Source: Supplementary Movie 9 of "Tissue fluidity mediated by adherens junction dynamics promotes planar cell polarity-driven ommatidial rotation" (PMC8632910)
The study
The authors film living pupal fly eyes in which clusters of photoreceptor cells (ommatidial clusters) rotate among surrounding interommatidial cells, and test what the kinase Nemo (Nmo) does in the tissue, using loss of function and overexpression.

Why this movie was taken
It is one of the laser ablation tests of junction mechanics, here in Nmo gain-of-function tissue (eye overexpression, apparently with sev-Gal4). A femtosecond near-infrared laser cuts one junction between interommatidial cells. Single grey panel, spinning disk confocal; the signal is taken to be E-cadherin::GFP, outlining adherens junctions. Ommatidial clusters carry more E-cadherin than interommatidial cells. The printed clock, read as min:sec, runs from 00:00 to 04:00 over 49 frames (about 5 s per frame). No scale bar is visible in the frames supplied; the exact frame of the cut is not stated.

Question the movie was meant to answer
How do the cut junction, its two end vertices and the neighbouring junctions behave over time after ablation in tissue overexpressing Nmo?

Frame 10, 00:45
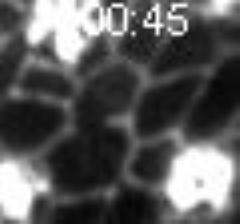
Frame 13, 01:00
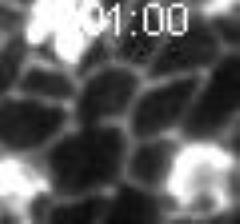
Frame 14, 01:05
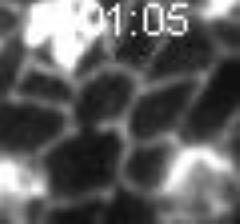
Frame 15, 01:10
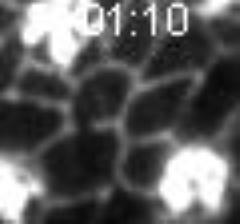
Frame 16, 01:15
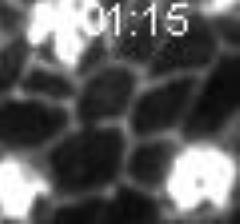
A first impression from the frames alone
Upper cell rounds into a smooth arch during the inward phase, then regains its corner. Frames: before the cut and during recoil the far side of the upper cell is peaked, with a corner where a border joins. From about frame 10 to 22 this side is a smooth arch, and from about frames 27-29 a clear corner returns and sharpens by frame 33. The arch appears as the vertices come together. The notes describe the vertices but not this shape change. Inference: the upper cell may briefly raise circumferential cortical tension, rounding its apex in a whole-cell contractile response, or the border pulling on that corner may slacken. The outline changes with little loss of area, so it differs from the shrinkage of the lower cell.

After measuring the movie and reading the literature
Uncut corner flattens briefly after a laser cut
After a laser cut one border of a fly eye cell, the corner on that cell's opposite, uncut side flattened into an arch for about a minute and then sharpened again, but this was seen at one corner in one movie and corners in uncut tissue sometimes do the same.

What limits this result comes first. There is one gain-of-function cut to look at, the only other cut with a visible matching corner does not show the effect, and corners in uncut tissue sometimes do the same thing.

In this movie the shape change itself is real. The far, uncut side of the upper cell is a peak where a border from above joins. After the cut it flattens to a smooth arch and later becomes a peak again. The corner turned through 64 degrees before the cut, 38 in frames 10-16 and 65 from frame 24. The apex sank toward the wound and rose again. Masking the clock and changing the arm length do not remove it, and stable border contrast argues against blur. It happened at 1 of 9 corners scored; the other eight stayed quiet.

Two details of the first description change. Flattening begins during the recoil and lasts beyond the fast inward phase; recovery is at frame 24. And the cell does not round up as a whole: circularity has no peak and area is kept.

The cause is untested. A passive shift in force balance at this vertex is the simplest reading, and the angle would then mean a relative drop in the outer border's pull of nearly 40 percent. The outline cannot tell a slack outer border from tighter flanks, and the outer border lies partly under the clock. A calcium-driven contraction has the right time scale, but in embryos it halves cell area. Myosin was not imaged.

Chance is a serious rival. With a similar tracer in uncut tissue, 4 of 28 corners dipped by 24 degrees or more and recovered. This apex scores 24 to 27, and nine corners were watched. Timing after the cut favours a link but does not prove it. In the nmo loss-of-function cut the matching corner stayed at 53-61 degrees throughout. In the wild-type cut it lies under the clock.

The paper measures only the ends of the cut junction. Its Figure 6e appears to be this cut at -15, 0 and 160 seconds, skipping the arch; Supplementary Figure 8 is loss of function only. Reading tension from vertex angles is established. I found no report of an uncut corner flattening and recovering after a single-junction cut, in limited searches. What remains is one unreported time course of one corner. The paper's eight gain-of-function cuts, scored blind at their far corners, would settle whether it is a response to the cut.

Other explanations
1. Spontaneous corner fluctuation, unrelated to the cut (about 0.35). FOR: in uncut tissue 4 of 28 corners in 8 cells dip by 24 deg or more, maximum 32, still 4 of 28 after a 3-frame median; GOF apex at the same 10 s sampling is 24.0 or 27.5 raw, 20.8 or 24.8 after the median. AGAINST: timing after the cut; the other eight corners of this movie are quiet. The uncut movie differs in scale, sampling and possibly genotype, and some of its dips may be tracing noise.
2. Active contraction of the upper cell, e.g. calcium-triggered (about 0.12). FOR: right time scale. AGAINST: no area loss in the arch, no whole-cell rounding, no flank-specific signal. Myosin not imaged.
3. Motion of the neighbour or ommatidial cluster above (about 0.05). Outer border is partly under the clock, so untested.
4. Focal shift or another apical level (about 0.03). AGAINST: stable border contrast through the arch; haze grows later, when the corner is sharp. No z-stack.

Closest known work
Nearest: PMC6787039 (opened, passages): force inference from vertex angles agrees with laser recoil, including in fly retina. Same link of angle to tension; static, not an uncut corner followed after a cut.
PMC8632910 (source, opened): same event, cut junction length only.
PMC4775222 (opened, passages): vertex angle before the cut correlates with recoil speed (r = -0.6) in the fly embryo; at the cut edge's own ends.
PMC6893293 (opened, passages): calcium uncaging contracts single fly cells to about half area within a minute; here area is kept.
PMC6291457 (abstract only): junction length is tuned to keep straightness as cells contract.
Left as new: only a time course of one uncut corner, across the cell from one cut, flattening and recovering.

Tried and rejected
Watershed segmentation leaked through the cut. Template tracking of flank vertices drifted to the wrong border. First fluctuation script failed, fixed in 23. First LOF trace mixed outlines; replaced by a merged-outline trace that held in every frame displayed. Wild-type trace failed at one of two corners. Whole-cell rounding rejected: no circularity peak. Arch as a readout of vertex spacing rejected: correlation changes sign.

